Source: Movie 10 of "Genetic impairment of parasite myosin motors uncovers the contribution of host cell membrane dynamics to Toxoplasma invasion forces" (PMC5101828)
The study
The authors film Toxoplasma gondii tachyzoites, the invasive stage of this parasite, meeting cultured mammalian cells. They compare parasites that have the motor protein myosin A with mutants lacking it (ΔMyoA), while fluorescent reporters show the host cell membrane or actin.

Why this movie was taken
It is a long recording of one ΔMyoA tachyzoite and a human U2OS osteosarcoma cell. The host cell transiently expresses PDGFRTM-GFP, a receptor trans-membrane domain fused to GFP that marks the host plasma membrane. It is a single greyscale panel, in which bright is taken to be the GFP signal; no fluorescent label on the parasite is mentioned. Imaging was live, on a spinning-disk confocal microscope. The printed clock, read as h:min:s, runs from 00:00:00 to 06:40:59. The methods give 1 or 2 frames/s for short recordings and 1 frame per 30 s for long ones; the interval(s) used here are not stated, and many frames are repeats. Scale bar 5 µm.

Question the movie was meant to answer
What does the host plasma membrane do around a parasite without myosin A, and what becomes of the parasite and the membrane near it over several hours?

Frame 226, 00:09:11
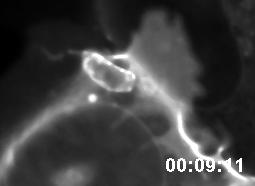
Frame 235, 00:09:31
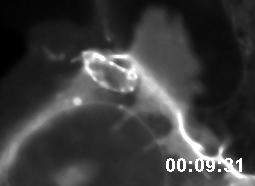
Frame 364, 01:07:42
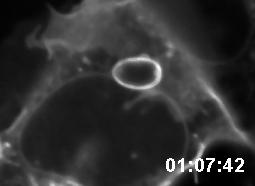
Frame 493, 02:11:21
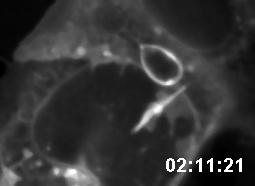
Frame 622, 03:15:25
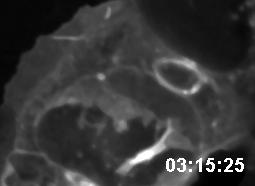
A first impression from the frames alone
Polar membrane patch that persists for hours on the compartment. Seen: a bright PDGFRTM-GFP cap marks one pole at 00:15:39 while the rest of the wall is faint. A brighter spot can be followed at apparently the same pole through 00:30, 00:45, 01:28, 02:11, 02:55 and 03:25 as the compartment turns. Established: a free transmembrane protein in a continuous fluid membrane a few µm across should even out within seconds to minutes. Inference: the patch may be stacked folds or a bound vesicle left at the closure site, a domain behind a diffusion barrier, or a stable host contact. It could act as a scar of where the wrap closed.

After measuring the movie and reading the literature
A bright membrane spot marks one vacuole pole
In one filmed host cell, a small bright spot of host membrane label stayed near one end of a Toxoplasma-containing compartment for about four hours and turned with it, until a refocus of the microscope took it out of view; what the spot is was not tested.

When Toxoplasma lacks myosin A, the host cell wraps it in membrane ruffles and pushes it into a vacuole. The first reader saw one end of the compartment stay brighter for hours and suggested a scar of closure. The spot is real in this one compartment. Its cause is untested: the movie has no bleaching, z-stack or junction marker.

I unwrapped the wall in the compartment's own axis. From frame 301 to 761, about four hours, the brightest point near that pole sits 21° from the long axis (IQR 18-24°), with local contrast 1.79 against 1.15 at the opposite pole. Its position varies by SD 7° relative to the compartment and 26° relative to the image. This co-rotation rests mainly on frames 301-449; afterwards the compartment hardly turns, and in the window 329-369 the comparison went the other way. The spot is about 0.8 µm long and often double.

Other findings limit it. The early cap is partly focus: its peak barely changes while the wall median rises from 50 to 134. Puncta first lay all round the wall, and a flank was equally bright at frame 385. The end at frame 763 coincides with a refocus, so it may merely have left the plane.

During entry the wrap closes on the right, the side of the later patch. But the other pole looks tethered to the cell edge at 281-291, and a gap from 07:24 to 09:11 breaks continuity. Of five other movies, one, Movie 9, shows clear polar patches, and it has them at both ends: 2.3-3.2 times the wall where ruffles collapsed and 1.7-2.5 at the entry side. So patches are not specific to closure. Movie 3 closes to a nearly even ring. A wrapping remnant remains the best single explanation, at 0.4; a slow-mixing domain, later delivery, intravacuolar membrane and tilt remain open.

The source paper prints this movie in Fig 3d with the bright pole visible and does not discuss it. A persistent dot at the vacuole's posterior pole is already known: junction RON proteins remain there for a few hours and were called a scar (PMC2642630; also). What is left as new is small: in one live compartment, a host transmembrane reporter, a class thought to be excluded by the junction, marks a lasting spot. Co-imaging RON4, z-stacks and bleaching would decide.

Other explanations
1. Domain that mixes slowly, host protein held by the junction remnant or another scaffold. For: persistence for hours. Against: the junction is described as excluding host transmembrane proteins. Untested (needs bleaching). 0.17.

2. Membrane delivered later, or intravacuolar membrane at one pole. For: vesicles dock on this wall (365-415); inward ESCRT budding is known. Against: the patch precedes those dockings; radial offset below resolution. 0.18.

3. Oblique or out-of-focus wall. For: explains part of the early contrast; the spot vanishes on refocusing; co-rotation also fits a tilt fixed in the compartment; a flank was as bright at frame 385. Against: a focal, often double spot of about 0.8 µm with contrast 1.5-2.0 is hard to obtain from a smooth tilted wall. Not excluded without z-stacks. 0.15 as the whole story.

4. Stable contact with a host structure outside, e.g. the nucleus edge. Against: the bright pole faces away from the nucleus at 301-341 (by eye). 0.06.

5. Label trapped in or on the parasite. No test available. 0.04.

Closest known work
Nearest: PMC2642630 (opened, passages): after the vacuole pinches off, the junction is still detected at the posterior pole for a few hours as a dot, with RON4/5/8 facing the host cytosol; called a "RON scar". Same: dot at one pole, hours. Different: parasite RON proteins in fixed cells; no host membrane reporter, no live tracking. Left as new: one live compartment in which a host transmembrane reporter marks a lasting spot; whether it coincides with the RON dot is unknown.
PMC5738351 (opened): RON4L1 and RON2 puncta at the posterior end after entry. Same differences.
PMC3053350 (opened): punctate residual junction in wild type; trails from the posterior end without RON8, suggested to reflect faulty junction integrity or pinching off.
PMC13440885 (opened): review; junction strips host transmembrane proteins; inward ESCRT buds.
PMC4169498 (opened): review; vacuole pinches off, junction may act as a seal.
PMC7566142 (not opened, abstract): proposed junction-derived plug in malaria vacuoles.
PMC5101828: source paper (opened). A later study of membrane fission by parasite twisting is recalled from memory; one search did not return it, so it is a lead only.

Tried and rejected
- First contour ran along the inner edge of the wall and failed at 257-271; replaced by the band maximum around a fitted ellipse. Frames 263 and 271 still failed.
- First Movie 9 measurement crashed; rerun in a check.
- Disappearance as biological fading: unproven, coincides with a refocus.
- Spot inside the lumen: one-pixel offset, not supported.
- Artefact fixed in the image: rejected by co-rotation over 301-449, though not in the sub-window 329-369.
- Bright flank at about -90°: often beside docked vesicles or neighbouring membrane by eye; not followed, but it shows the polar spot is not the only uneven part of the wall.
- Patch as a specific mark of closure: not upheld, because Movie 9 has patches at both ends.

